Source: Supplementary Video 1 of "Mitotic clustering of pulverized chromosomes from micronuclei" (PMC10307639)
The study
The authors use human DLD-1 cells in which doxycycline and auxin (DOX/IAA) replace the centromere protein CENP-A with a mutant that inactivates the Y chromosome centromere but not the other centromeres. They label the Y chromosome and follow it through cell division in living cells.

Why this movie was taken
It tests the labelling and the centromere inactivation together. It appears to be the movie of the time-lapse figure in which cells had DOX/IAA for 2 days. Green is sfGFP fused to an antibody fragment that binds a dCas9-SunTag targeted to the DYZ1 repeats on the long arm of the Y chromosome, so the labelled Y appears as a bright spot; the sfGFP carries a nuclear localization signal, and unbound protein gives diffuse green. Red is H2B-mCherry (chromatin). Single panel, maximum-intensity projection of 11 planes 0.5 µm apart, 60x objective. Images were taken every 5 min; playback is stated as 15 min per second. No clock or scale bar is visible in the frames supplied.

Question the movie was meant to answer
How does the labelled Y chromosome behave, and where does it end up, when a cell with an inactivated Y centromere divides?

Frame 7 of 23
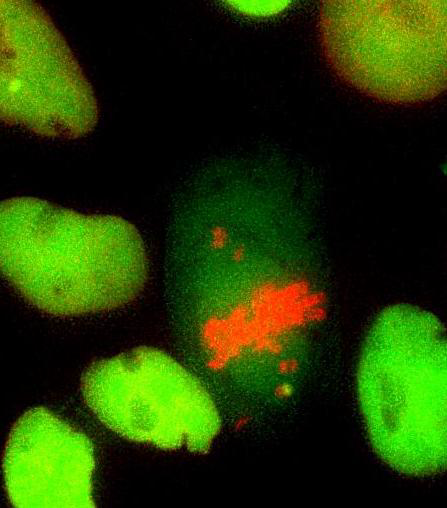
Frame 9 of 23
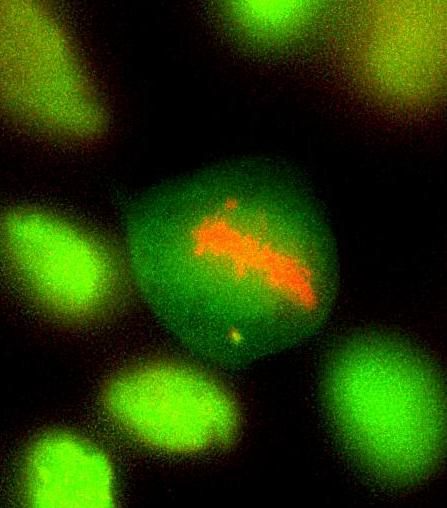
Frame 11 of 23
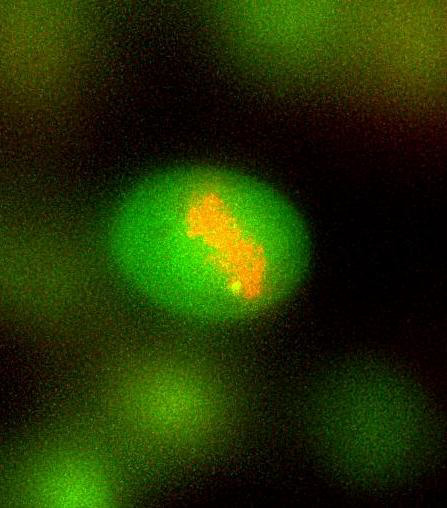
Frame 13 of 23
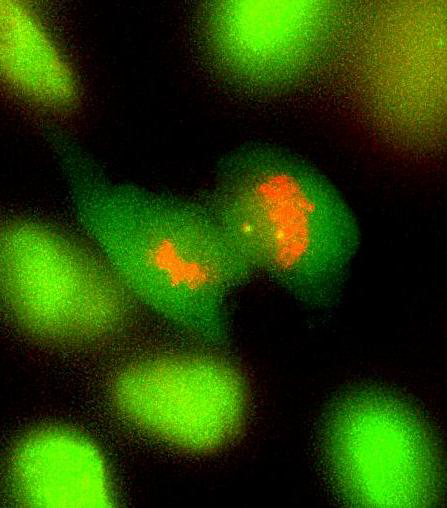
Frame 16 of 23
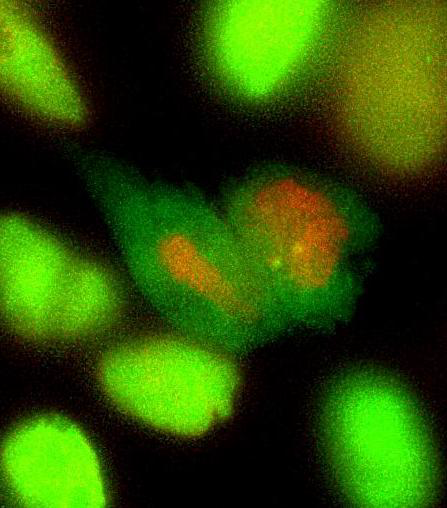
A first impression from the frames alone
The Y appears to be inherited by the pole opposite the one it sat beside in metaphase. Seen: in frames 9-11 the Y lies on one polar side of the plate. In frame 12 the plate has split roughly along the axis predicted by frame 11, yet the Y lags behind the other chromosome set. In frame 13 both DYZ1 foci are in that other daughter. Inference: a chromosome without kinetochores would be expected to fall passively to the pole it was nearest. Here it may have been pushed past the equator or slipped around the end of the plate. It may instead have gained a late attachment to the far pole, or been swept by furrow and midzone flow. The notes treat the late approach and the two-to-none outcome separately and do not mention this side switch. Spindle rotation in the 5 min gap, or tilt in projection, could also produce it.

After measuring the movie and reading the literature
Late-arriving Y reaches midline, then joins far daughter
In one dividing human cell, a Y chromosome with a disabled centromere waits on one side of the chromosome plate, overlaps the plate's edge just before the split, and then lags while both of its copies end up a few micrometres past the midline on the other side.

What cannot be tested comes first. This is one division, seen every 5 min as a 5 µm projection, with no marker for poles, microtubules or kinetochores. The decisive test, pole-labelled 3D tracking in many cells, could not be run, and the paper's other movies do not repeat the behaviour: 0 of 2 scorable. Those follow micronucleus-derived fragments, not an intact Y, so they argue against generality only loosely.

The end points are real. A Y chromosome with its centromere targeted for inactivation lies 77 and 48 px to the lower left of the plate axis in frames 9 and 10. In frame 12 its two foci are about 9 and 25 px beyond the midpoint of the separating sets, on the upper right, and also beyond the furrow, whose waist is at -4 to -8 px. In frame 13 both are in the upper-right daughter.

The first reader's middle step does not hold. In frame 11 the Y is not beside a pole: it overlaps the plate in projection, about 15 px off its axis and near one end. A chromosome already at the equator has no nearest pole to abandon. The most economical reading is late arrival, then lagging, with both sisters left a little past the middle.

Several results temper this. The approach is not a steady drive: plate turning explains about half of the change from frame 9 to 10, and from 8 to 9 the Y moved away relative to the turning plate. Extrapolation to -15 px in frame 12 falls between the observed -9 and -25, but rests on three points. In-plane rotation cannot explain the last step (about 4 deg). Tilt, or a slip around the plate's end, remains possible, since the right-hand set is seen obliquely and the daughters look unequal. Who owns the micronucleus at the end is unsettled.

Fig. 1b prints this cell, and the text describes sister separation with one copy entering a micronucleus; it does not discuss side. The nearest known result is that micronuclear chromosomes can align, separate, lag and go together to one daughter (PMC6505630). That paper finds such co-segregation rare for first-time laggards, so this cell is a modest new instance. Late-aligning chromosomes are also known to lag (PMC6359495). What remains new is a comparison of early side with inheriting daughter in a single cell, which cannot support a rule.

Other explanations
1. In-plane spindle rotation between frames 11 and 12: under 5%. Observed turn about 4 deg; turning alone would leave the Y at about +14 px. Rotation does contribute in earlier frames.
2. Tilt or projection, or slipping round the plate's end without reaching the equator: about 25%. FOR: 5 µm depth, focus moving, daughters unequal in frame 13 (2,900 against 1,265 px), right set seen obliquely, Y at the projected end of the plate. AGAINST: 48-91 px offsets in frames 8-10 are well outside the plate. It cannot explain away both foci being past the furrow in frames 12-13, but it could make the size and timing of the crossing wrong.
3. Wrong object: about 2%. A single H2B-positive green focus is followed, becoming two at anaphase.
Mechanisms not separable here, and not exclusive of the best explanation: late attachment to the far pole (FOR: one focus joins the upper-right nucleus; AGAINST: both trail); furrow or midzone flow (FOR: peripheral position; cannot be timed at 5 min); polar ejection on the arms (unmarked).
The first reader's premise, that a kinetochore-less chromosome should fall to the nearest pole, does not apply to one already overlapping the equator. Loss of this Y's kinetochore was not shown in this cell.

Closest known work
PMC6505630 (passages read): nearest. In PtK1 cells micronucleus-derived chromosomes align, sisters separate, lag, co-segregate to one daughter and form micronuclei; first-time laggards are displaced to one side of the furrow. It says two sisters going to the same daughter is rarely observed for first-time laggards. Same: alignment, separation, lagging, one daughter. Differs: here a first-time missegregating Y from the main nucleus; in the passages read I found no score of metaphase side against daughter.
PMC6359495 (passages read): late-aligning chromosomes lag more often. Differs: intact kinetochores; no side score in the passages read.
PMC6051344 (passages read): 77.3% of micronuclear chromatids misalign; those that align still segregate unequally.
PMC9101661 (passages read): review of missegregation routes of polar chromosomes.
PMC13396663 (passages read): acentric arms in human embryos leave the spindle and are gained or lost.
PMC5372006 (abstract only): congression does not require bi-orientation.
PMC10307639 (source).
Left as new: only the side comparison in one cell.

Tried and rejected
In-plane rotation as the whole cause of the last step: rejected. Threshold dependence: none that changes a side. Repeat in Videos 2 and 4: came out against, both keep their side. Steady approach, my first wording: withdrawn, because turning of the plate explains much of frames 8-10. First furrow profile included blurred neighbours; replaced by a contiguous waist measurement at five thresholds. Micronucleus ownership at the end: unsettled. Weak extra spot calls in Video 2 ignored. Video 4 frames 17-18: nearest-chromatin readout confused by neighbouring cells and not used.

